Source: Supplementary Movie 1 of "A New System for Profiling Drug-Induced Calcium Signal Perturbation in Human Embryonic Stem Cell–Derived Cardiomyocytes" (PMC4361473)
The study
The authors culture Cytiva cells, a mixed population made from the human embryonic stem cell line H7 of which about half are cardiomyocytes, follow their calcium handling over days in culture, and develop an analysis of calcium signals for testing drugs.

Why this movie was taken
It is one of three movies of the same cell batch at different culture ages (days 3, 4 and 7 after seeding); this one is day 3 (batch 7396634). No drug treatment is mentioned for it. Left panel: the calcium dye fluo-4 (green, brighter when calcium rises), by confocal microscopy with a 63× objective at 37 °C. Right panel: a greyscale view that appears to be transmitted light of the same field. The methods give one image every 100 ms; the printed clock runs from 09:18:54 to 09:19:24, about 30 s. No scale bar; the methods give an imaged region of 0.021 mm².

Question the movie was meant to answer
What, if anything, do the calcium signal and the cells' movement do over time at this culture age, and how do the cells compare with one another?

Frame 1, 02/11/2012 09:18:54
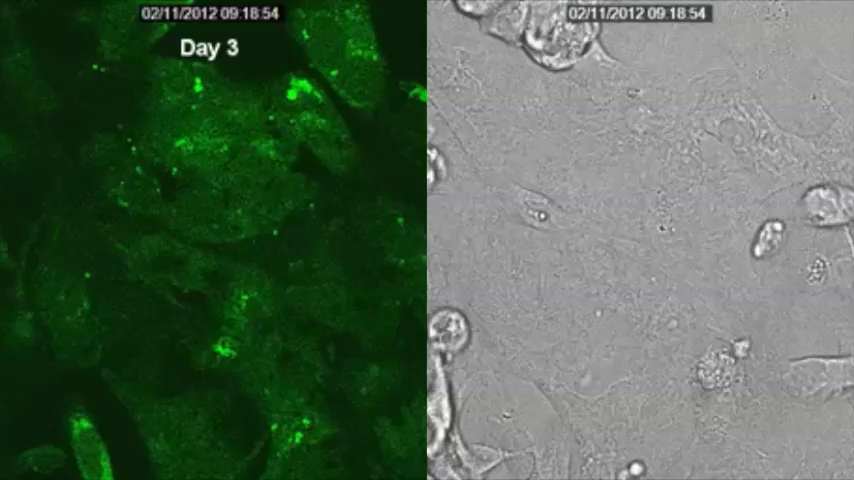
These human embryonic stem cell-derived cells form a mixed sheet in which about half should be cardiomyocytes; the rest are other cell types that need not beat. In a working cardiomyocyte, an action potential opens L-type calcium channels, the entering calcium triggers ryanodine receptors to release more from the sarcoplasmic reticulum, and the myofilaments shorten. SERCA and the sodium-calcium exchanger then clear the calcium. Gap junctions can pass the excitation between neighbours, so coupled cells would flash together. Fluo-4 reports this cytosolic calcium, and 100 ms sampling should catch each transient. The recording asks whether, three days after seeding, these cells fire, move and agree in timing, without any drug.

At this moment most cells hold a low, diffuse fluo-4 signal, consistent with resting calcium between transients, although one frame cannot separate rest from silence. Cells differ in brightness, which may reflect dye loading or thickness as much as calcium. The brightest patches and puncta sit inside cells, some probably around nuclei, and may be dye trapped in organelles. In transmitted light, most cells have spread into a thin, nearly continuous layer, while a few rounded, refractile ones are probably poorly attached or dying. No striations are evident, so I cannot yet tell which cells are cardiomyocytes.

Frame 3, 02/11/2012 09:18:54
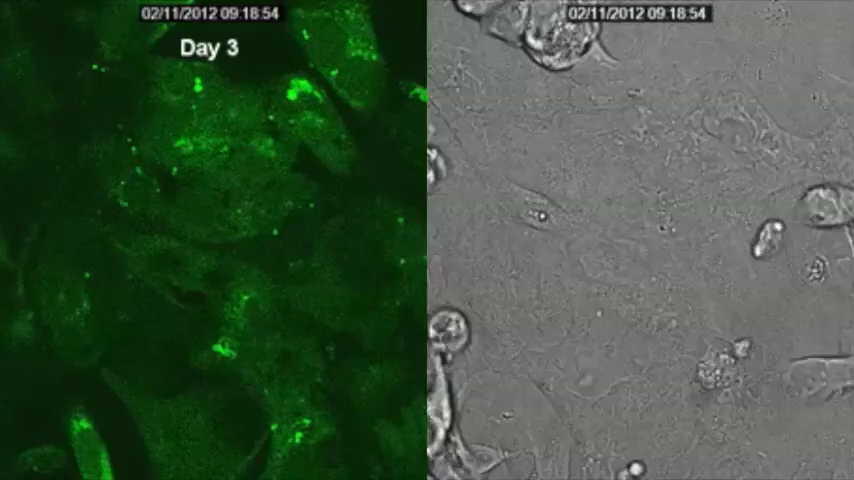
The cells stay at rest over this interval, which lies within a single second of the clock: no cell shows a clear fluo-4 rise, and neither the spread layer nor the rounded cells shift or shorten. The transmitted view dims evenly across the whole field while cell outlines hold their places, so this is an illumination or video change and not contraction.

A cardiomyocyte in this state would be keeping cytosolic calcium low, with SERCA and the sodium-calcium exchanger balancing leak and its L-type channels mostly closed. So short a quiet stretch fits a pause between beats as well as cells that do not fire at all.

The bright puncta keep their positions and roughly their brightness. That argues against calcium sparks, which in other cardiomyocytes fade within tens of milliseconds, and modestly supports the earlier guess of dye held in organelles.

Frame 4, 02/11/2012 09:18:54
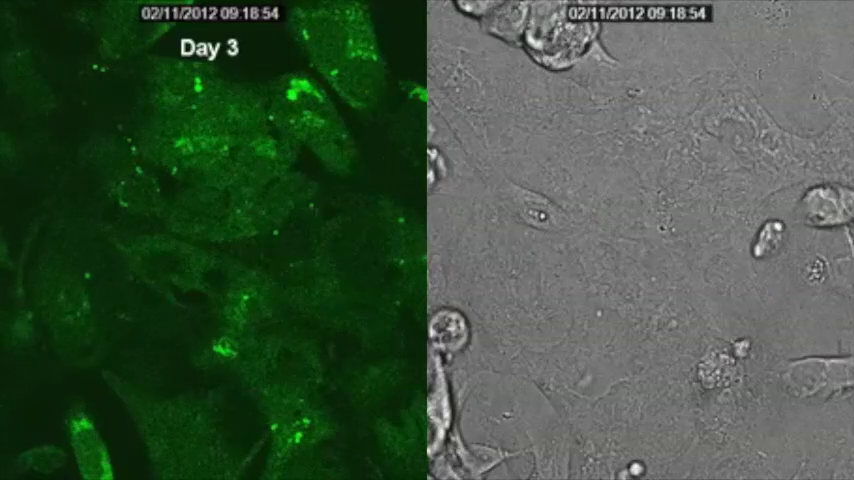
The cells are still at rest, with no calcium transient in any of them over this interval, which falls within the same clock second. The broad central cells and the elongated neighbour beside them look marginally brighter and grainier in fluo-4. That difference is no larger than frame-to-frame flicker, and it doesn't spread from a starting point or rise sharply as calcium-triggered release would.

No cell edge, granule cluster or rounded cell shifts in transmitted light, so there is no sign of shortening either. The bright intracellular clusters also stay in place, which again fits trapped dye better than repeated local calcium release.

Because the quiet is shared, it can't yet separate coupled cardiomyocytes waiting between beats from silent cardiomyocytes or non-cardiac cells. A pacemaking cell could be depolarising slowly toward threshold now without any change in fluo-4, since the dye reports calcium and not voltage.

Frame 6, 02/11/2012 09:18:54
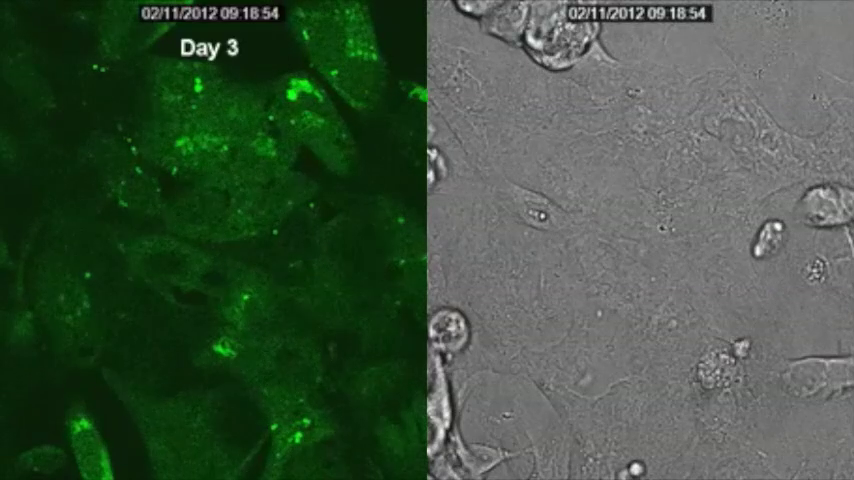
The cells remain at rest, still within the same clock second: no fluo-4 transient rises in any of them, and no cell edge or granule cluster is pulled in transmitted light. The central cells' cytosol looks slightly smoother, without the extra grain of a moment ago, while the puncta on either side keep their spacing. The earlier graininess was therefore image noise and not the start of calcium release, which would have grown.

The cell below the central group holds its diffuse dye around darker ovals, which may be nuclei or vacuoles. That uneven resting pattern probably reflects where dye and organelles sit, so baseline brightness remains a poor guide to which cells are cardiomyocytes. Only a timed rise and fall could show that, and the quiet so far is still too brief to tell a pause between beats from silence.

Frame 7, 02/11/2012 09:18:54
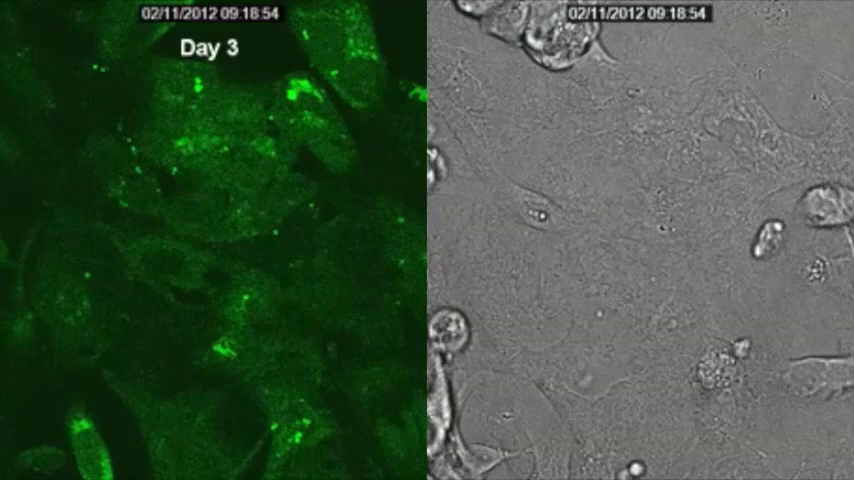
The cells did not fire or move over this interval, still within the same clock second: no fluo-4 transient rises above the flicker in any cell, and no edge, granule cluster or rounded cell moves in transmitted light. The central cells look grainier and their borders slightly sharper than just before, but their average signal is the same and their puncta keep the same spacing, so this is image noise and not a calcium rise or shortening.

The cell below the central group still shows dimmer ovals within its diffuse dye, so these are stable structures and not passing local drops in calcium. Vacuoles are at least as likely as nuclei, since fluo-4 often enters nuclei in other cells.

Any cardiomyocytes here are therefore probably still holding cytosolic calcium near its resting level. With under a second on the clock, that remains compatible with a pause between beats.

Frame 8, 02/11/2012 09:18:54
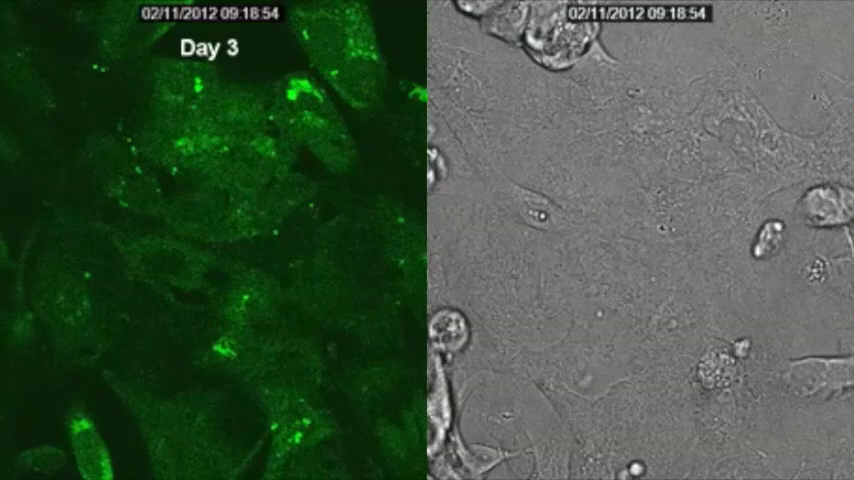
No new physiology can be read at this moment, because the image repeats the one just before it, so stillness between the two says nothing about the cells. The comparison that counts is with the start of the recording, less than a second ago. Against that, fluo-4 is unchanged beyond flicker in every cell, and the dim cells between the bright clusters are as quiet as the brighter central group. Cytosolic calcium is probably near its resting level in all of them.

The rounded, vacuole-filled cell and the elongated refractile cell it touches have also kept their shape and spacing since the start. A contracting neighbour would probably tug on such loosely held cells, so nothing close by seems to have shortened in that short time. Weak contraction can't be excluded, because three days after seeding myofibrils may be too sparse to move a cell visibly. A fluo-4 transient would probably be the more sensitive sign of a first beat.

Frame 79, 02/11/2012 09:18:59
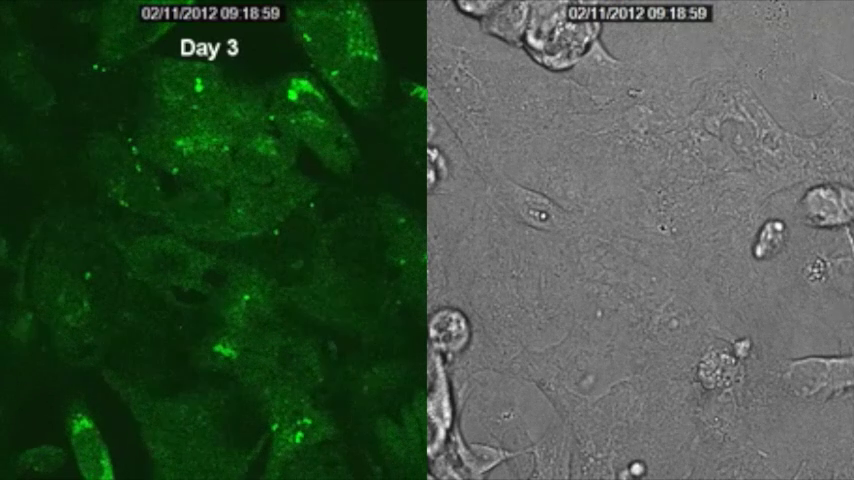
The cells stayed silent through these five seconds, up to 09:18:59. Fluo-4 followed image by image shows no transient in the central group, its elongated neighbour, the vacuolated cell below or anywhere else. No cell-sized area rises by more than about 2% for a few tenths of a second, and a 5% rise would have stood out. In one study of other human stem cell-derived cardiomyocytes the average rate was about 22 beats per minute (PMC5754453), enough for one or two beats in this time. Cytosolic calcium was therefore held near rest by extrusion and uptake, and not restored after unseen beats.

In transmitted light the spread cells, the rounded cells and the vacuole-filled cell show no brief tug, so there is no sign of shortening either. The bright intracellular clusters have persisted for seconds, which strengthens the case for dye held in organelles over calcium sparks. The cluster below the central group has dimmed by about 5% while the central cytosol has not changed, so that loss is local and not a fall in the cells' resting calcium. Five seconds is still too short to exclude slow firing.

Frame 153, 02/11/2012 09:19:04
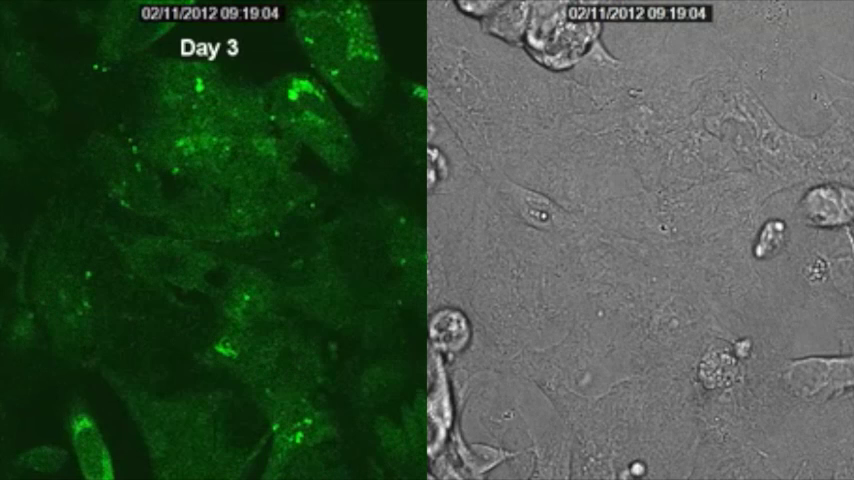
The cells are again silent over this interval, up to 09:19:04. No fluo-4 transient appears in any image, in the central group, its elongated neighbour or the dimmer surrounding cells, and no cell-sized area departs from its baseline by more than flicker. The lower cell's dark ovals look less distinct, but that change is also within frame-to-frame flicker. In transmitted light the spread and rounded cells show no twitch and keep their outlines.

Ten seconds without a beat makes a pause between frequent beats unlikely, since a rhythm of about 22 per minute, as in another human stem cell-derived culture, would have produced three or four. Slow or irregular firing, or no firing, is now the better reading. Diffuse calcium has drifted by only a few percent or less, which argues against progressive overload; the slow loss from the bright cluster below continues and has reached about 7%. Silence could reflect weak pacemaking, immature calcium release or non-cardiac identity, which these frames cannot separate.

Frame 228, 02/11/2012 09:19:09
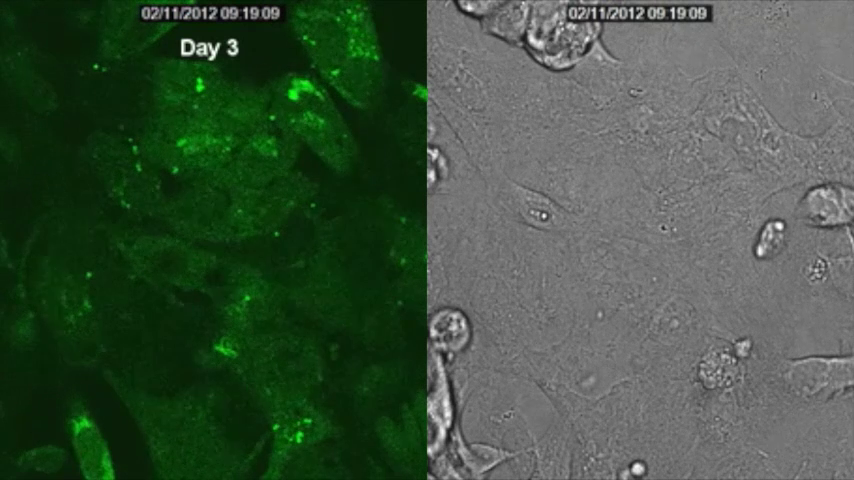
The cells have now been silent for fifteen seconds, half the recording, up to 09:19:09. Fluo-4 in the central group, its elongated neighbour and the vacuolated cell below shows no transient in any image of this interval, and no cell stands out from the others with a rise of its own. The spread layer, rounded cells and vacuole-filled cell do not twitch in transmitted light.

A regular rhythm that happens to rest at each look is ruled out, because the seconds between were also quiet. Any cardiomyocyte here would have to fire less often than about four times a minute to have escaped so far. Membrane potential is not reported, so a cell could still be depolarising slowly, or making electrical events too weak to open enough L-type channels for detectable calcium release.

The resting state is otherwise steady: diffuse dye has slipped by about 2% in the central group, as mild bleaching could do, and attachment looks stable.

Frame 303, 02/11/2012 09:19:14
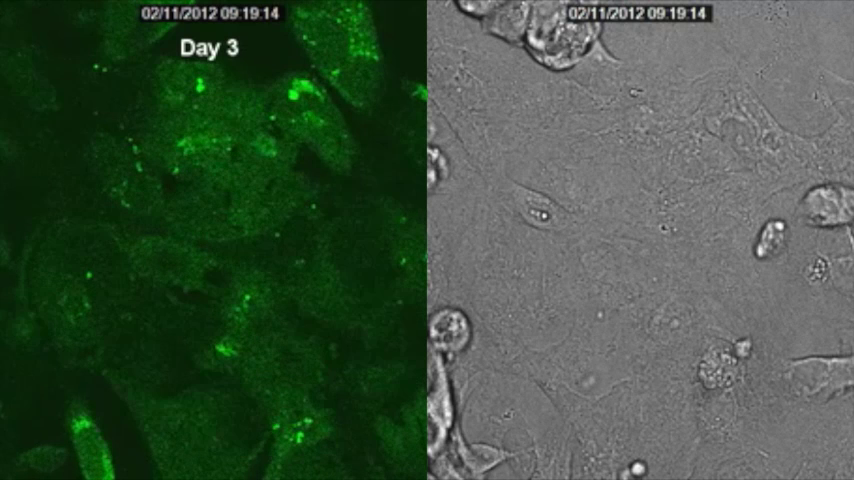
The cells remain silent through 09:19:14, about twenty seconds in. No cell shows a fluo-4 transient in any image of this interval, and in transmitted light the thin sheet and the rounded and vacuole-filled cells never tug or shorten.

The central cells' diffuse dye looks more even, and small dark pockets beside their puncta and along the border with the elongated neighbour stand out more. Without any general rise, this is more likely a slight rendering or focus change than calcium release. The pockets are probably dye-excluding vacuoles or gaps between cells. In the cell below, the large dark oval has brightened by about 5% since the start, while the bright cluster beside that cell has lost about 11%. Opposite changes so close together do not look like a shared change in cytosolic calcium. They suggest that a slightly different depth is now in the optical section, perhaps with some bleaching.

Resting calcium still shows no sustained build-up. The cells share silence, which is no evidence of coupling, since uncoupled quiet cells would look the same.

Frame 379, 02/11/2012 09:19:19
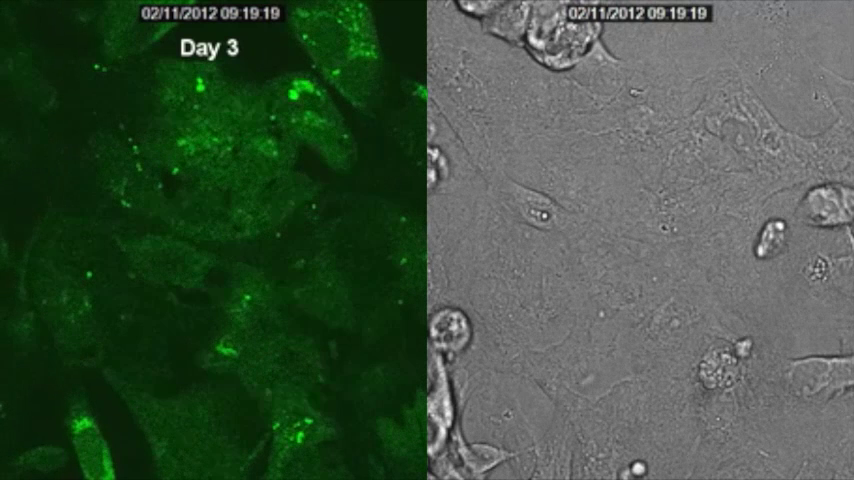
The cells are still silent at 09:19:19, about 25 seconds in. Diffuse fluo-4 shows no transient in the central group, its elongated neighbour or the dimmer cells at any point in this interval, and the spread and rounded cells show no twitch in transmitted light.

Inside the central group, one small bright patch has changed from ring-like to more compact, and several faint puncta in the cell below have dimmed while its brightest one persists. The large dark oval in that cell has filled in to about 9% above its starting level, and the bright cluster has lost about 16%. These are slow trends built up over many seconds and have no cell-wide rise with them, so they are not beats. A slight shift of cells or organelles relative to the thin confocal section would explain brightening and dimming side by side, and bleaching may add to the loss.

The cells therefore agree only in being quiet. Firing at the rate common in other human stem cell-derived cardiomyocytes is excluded for this stretch, but silent cardiomyocytes and non-cardiac cells look alike.

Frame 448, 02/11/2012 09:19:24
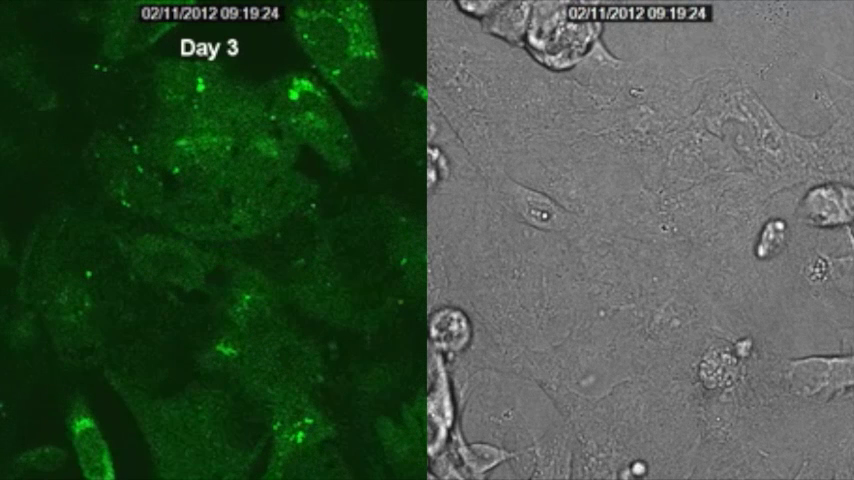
The cells end the recording as silent as they began it. Up to 09:19:24, about 30 seconds in, no fluo-4 transient appears in the central group, its elongated neighbour, the cells below or anywhere else in the field, and no cell edge or rounded cell tugs in transmitted light. Any cardiomyocytes here kept calcium extrusion and uptake balanced against leak, with no overload, shortening or detachment.

The streaked look of the central bright patch and the last-moment dimming of a punctum below are small rendering changes. The slow trends are real, however. The bright cluster below the central group ends about 17% dimmer than it began and puncta of the elongated neighbour about 7% dimmer, while diffuse cytosol in the central group has lost only about 3%. The large dark oval in the lower cell ends about 10% brighter, and the smaller dark pocket next to it about 10% darker. Bleaching cannot brighten anything, so a slight change in the depth imaged, or organelles shifting within it, is probably part of the cause.

These cells did not beat at a detectable size in 30 seconds. That fits silent or immature cardiomyocytes, non-cardiac cells, or firing slower than about twice a minute; it shows nothing about coupling.

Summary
A working cardiomyocyte turns an action potential into calcium entry through L-type channels, ryanodine-receptor release and shortening. SERCA and the sodium-calcium exchanger then restore rest. On day 3, before any drug, the cells showed only the resting part of this cycle. Followed image by image at 100 ms for 30 s, fluo-4 shows no transient anywhere in the field. No cell-sized area rises by more than about 2.4%, although a 5% rise would have been detected. Transmitted light shows no beat-like movement either.

The same kind of measurement finds beating readily in the same batch later. On day 4 fluo-4 typically doubles across the whole field about every 1.6 s, and the cells move with each rise. On day 7 it rises about every 1.4 s, but only in part of the field. Day 3 silence is therefore not a failure of the method to see beats of that size. The cells' calcium extrusion and uptake probably balanced leak: diffuse signal fell by only about 3% in the central group, with no sign of overload.

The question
Answered for this field. On day 3 neither calcium nor cell shape pulses in 30 s. The cells differ in resting brightness and in their bright clusters, but all are alike in being quiet. With no event to time, this movie cannot show synchrony or coupling. On day 4 the cells rise together, so excitation is coordinated across the field by then, probably through gap junctions.

Why they are silent on day 3 is not shown. Cells may still be recovering excitability and contacts after seeding, may lack a pacemaker, or may be non-cardiac in this field; firing slower than about twice a minute is also possible. A delay before beating has precedent: engineered tissues cast from dissociated human embryonic stem cell derivatives began coherent contraction after 5–10 days (PMC3197640). These movies appear to show different fields, one per day, so a change with age is likely but not proven. Pacing, caffeine and troponin staining would separate the alternatives.

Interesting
First, the bright cluster below the central group steadily loses about 17% of its signal, while a large dark oval in the cell beside it brightens by about 10% and a smaller dark pocket darkens by about as much. Bleaching could explain the losses but not the gain, so a slow change in the depth imaged, or organelles shifting within the section, is probably involved. Confidence is high for the changes, moderate for a depth effect, low for any change in organelle calcium. A short image stack over time, varied laser exposure and co-labelled organelles would test this.

Second, the whole field glides slowly in one direction, by about 0.6 µm if the panel shows the full imaged area, faster at first and then settling. Both panels and all their parts move nearly together, so this is almost certainly the dish or stage and not crawling or contraction. Confidence is high; fixed substrate marks would confirm it.

Third, a granular, vacuole-filled cell persists beside quiet, spread neighbours. It may be stressed or dying after seeding, or simply a vacuolated non-cardiac cell. Confidence is moderate that it is abnormal, low about its identity. Viability dyes, troponin staining and hours-long imaging would tell.

